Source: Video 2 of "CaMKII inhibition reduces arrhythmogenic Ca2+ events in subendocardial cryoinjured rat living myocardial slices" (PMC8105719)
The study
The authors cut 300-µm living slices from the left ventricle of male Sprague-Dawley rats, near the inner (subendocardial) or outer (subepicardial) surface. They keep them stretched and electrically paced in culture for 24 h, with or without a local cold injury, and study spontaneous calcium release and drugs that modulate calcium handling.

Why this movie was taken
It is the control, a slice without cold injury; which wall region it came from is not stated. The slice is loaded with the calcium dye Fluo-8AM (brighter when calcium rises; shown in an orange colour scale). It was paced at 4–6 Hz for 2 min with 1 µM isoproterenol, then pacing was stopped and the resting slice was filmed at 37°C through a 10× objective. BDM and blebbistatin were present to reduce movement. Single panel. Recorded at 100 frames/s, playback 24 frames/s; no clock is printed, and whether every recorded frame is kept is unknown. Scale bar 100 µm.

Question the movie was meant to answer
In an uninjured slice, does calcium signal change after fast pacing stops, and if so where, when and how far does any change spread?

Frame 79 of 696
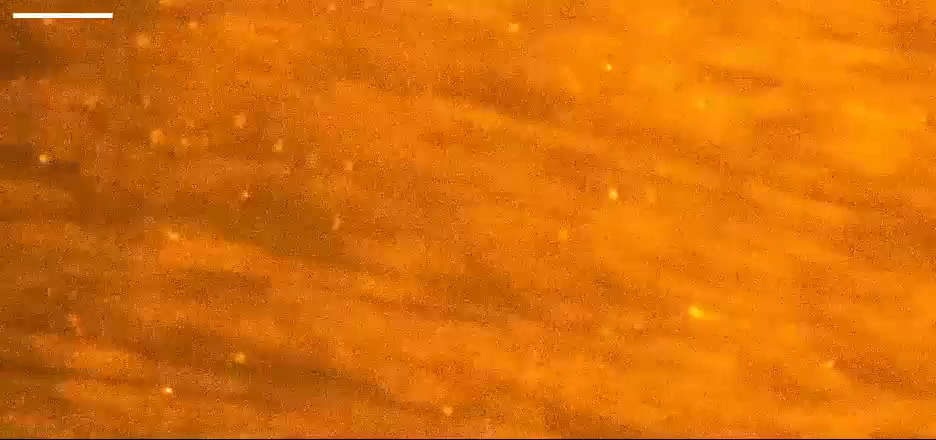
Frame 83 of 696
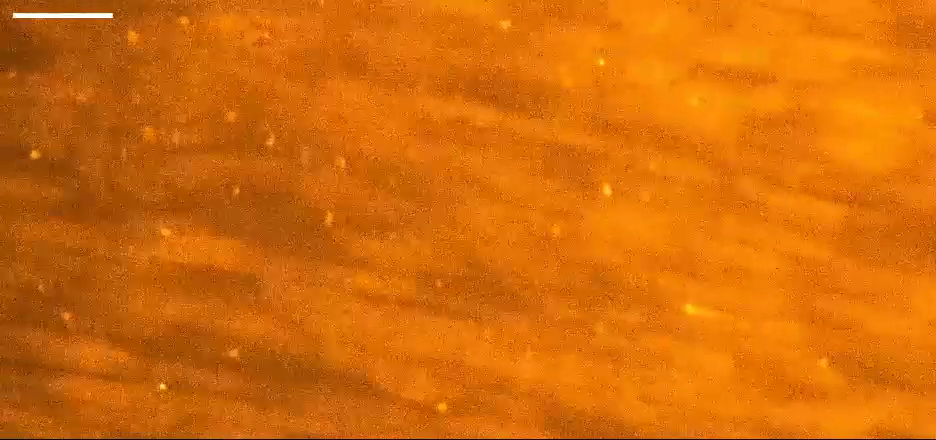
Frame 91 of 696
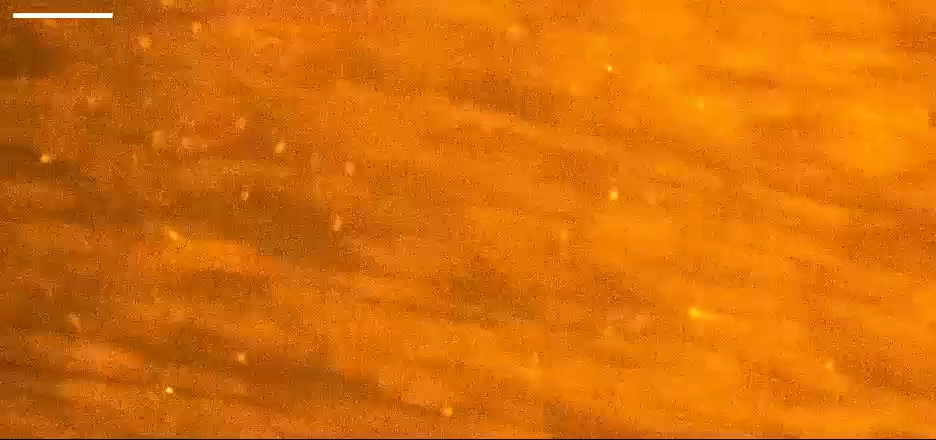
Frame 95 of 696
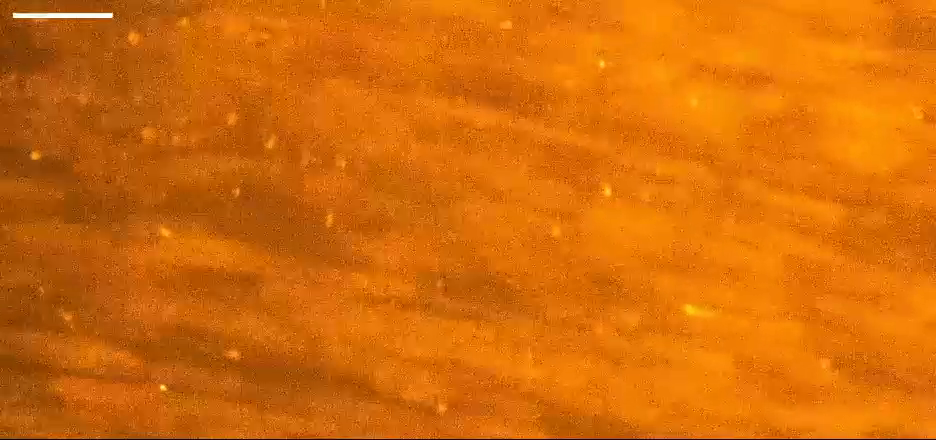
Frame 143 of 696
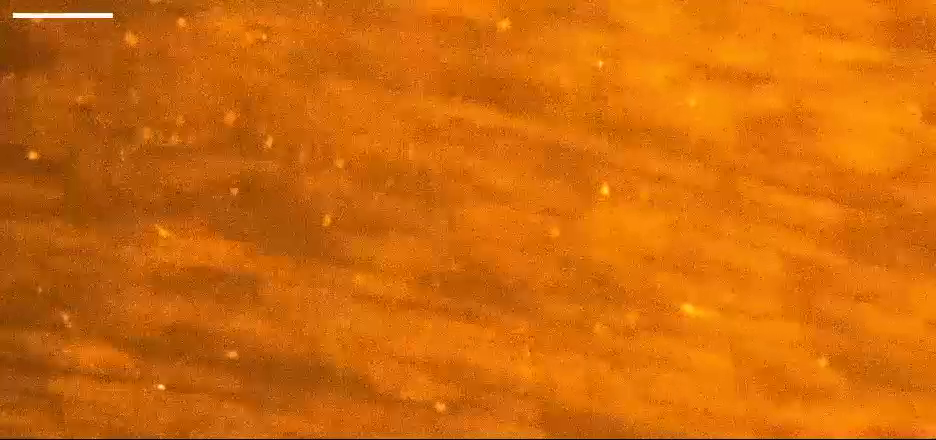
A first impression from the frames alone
Local waves look much larger than the paced calcium transient. The notes measure paced transients at about 2–2.7% of whole-field Fluo-8, but single-fibre waves at about 10–20% above the cell's rest. Haze alone should work the other way. In a synchronous beat the out-of-focus cells brighten too, whereas a wave is diluted by resting cells above and below it. Wave-prone cells may therefore give weak paced release, for example because BDM, culture or incomplete recovery at 4 Hz limits triggered release, and then discharge a fuller store at rest. Alternatively, only some cells in the field may respond strongly to pacing. The two numbers come from different regions and the display scale may be nonlinear, so the mismatch is a lead and not yet a result.

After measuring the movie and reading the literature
Resting calcium waves outshine paced beats, one slice
In one uninjured heart slice, calcium waves at rest made small spots about three times brighter than each paced beat did (all 19 wave events, about 14–16 sites), because paced beats were weak across the view; the one comparable movie, of an injured slice, showed the reverse, and the cause is untested.

After fast pacing stops, scattered myocytes in this uninjured slice light up singly with calcium waves along the fibres. The first reader thought these waves larger than the paced beats, but had compared a few fibres with the whole field. I measured both in the same pixels.

No mechanism could be tested: there is no store measurement, no confocal depth and no raw data, and there is one slice per condition. The only comparable movie shows the reverse.

Locally the mismatch is real here. In 19 of 19 wave events, at about 14–16 sites, the wave exceeded the paced rise: median 11.1% of rest against 3.3%, or 4.6% with the lifted baseline. It is a statement about local peaks. Averaged over larger fibre regions the ratio falls to about 1.9, and in 4 of 16 regions the paced peak above rest was higher than the wave. The detector also found 8 dips against 19 rises; five rises exceed the deepest dip, and all five keep ratios of 3.5 or more. Wave-size beats added to resting frames and moved as the tissue moves came back at full size.

The first reader's specific explanations fare less well. Wave pixels are not weak responders: 3.04% per beat against 2.53% elsewhere. Strong responders are absent apart from one site at the top edge. The whole view is weak.

In the cryoinjured slice, waves are similar in percentage (10.7%) but paced rises are 26.7%; only 2 of 113 detections exceed 1. So the beats differ more than the waves. Video 3's order matches rat trabeculae, the nearest study I opened, where waves were lower than stimulated transients. What is new is one slice with the opposite order.

The source plots paced transients under this protocol, with single control slices from about 1.02–1.04 to 1.33; this movie resembles the weak end. Wave amplitude was not reported in what I read. I infer, without a test, that the trigger was weak relative to the store; reduced L-type current has that combined effect in sheep atrial cells. BDM or rate alone is unlikely, because by Methods the other slice had the same drugs and its pacing period was shorter.

A serious rival is that surface cells barely follow pacing and the beat is haze from deeper tissue: wave sites exceeded a uniform null in only 12 of 19 cases, though the paper counts about 5% unresponsive surface cells.

This is a sound local measurement in one weak slice, and not a general rule.

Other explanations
1. Superficial, in-focus cells follow pacing poorly (damaged, uncoupled, not captured) and the small synchronous rise is haze from deeper tissue: 30%. For: smooth rise; 7/19 wave sites do not exceed the uniform null. Against: 15/19 exceed their surround, median ratio 1.4, although contrast lost in registration could imitate this (fine paced map correlates -0.41 with rest brightness); the paper counts only about 5% non-responsive surface cells. Not excluded.
2. Motion, display scale, event selection or compression as main cause: 10%. Same-pixel ratios cancel linear offset and gain; the colour table matches in both movies; added rises were recovered; the same pipeline gives the reverse order in Video 3. Raw nonlinearity is untested, and choosing pixels at the wave peak favours waves in both movies.
3. Wave-prone cells specifically have weak triggered release: 5%. Wave pixels rise 3.04% per beat against 2.53% elsewhere.
4. Only some cells respond strongly to pacing: 3%. The 99.9th percentile of paced rise is 8.0 units, with one stronger site at the top edge.
5. Sampling missed beat peaks: 2%. Phase fitting used ten beats.

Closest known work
Nearest: PMC6062622 (opened). Rat trabeculae, isoproterenol plus caffeine, Rhod-2 confocal. Same: waves and stimulated transients in the same myocytes of intact rat muscle. Differs: waves were LOWER than induced transients, as in Video 3 and opposite to this movie. Left as new: one slice with the opposite order, measured in the same pixels.
PMC8105719 (source, opened): plots slices with small paced transients; no wave amplitude seen.
PMC4312356 (opened): sheep atrial myocytes; reducing L-type current lowers the systolic transient and raises SR content. Supplies the known kind; differs: atrial, isolated, no wave comparison in the passages read.
PMC7921450 (opened): rat right ventricular myocytes after infarction, waves after 4 Hz pacing, smaller transients with more local waves. Differs: wave frequency and spark mass, no same-cell wave-to-beat ratio in the passages read.
PMC4290493 (opened): intact mouse heart, Fluo-8, 4 Hz, 15–25% amplitude variation between neighbours; waves not studied.
PMC5742703, PMC8409902, PMC4522161 (opened): background; no matching comparison in the passages read.

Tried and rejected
A folding script failed on syntax and the first Video 3 fit on an indexing fault; both replaced by a check. The region table of a check prints wrong region sizes (the size column only) and dilutes waves; its amplitudes are now reported as evidence against. Alternation between beats: no more than at a control frequency. Strong responders: none beyond one top-edge site. Wave cells as weak responders: not supported. Excess over surround as proof that wave sites follow pacing: weakened by the uniform null. Literature searches: checks.

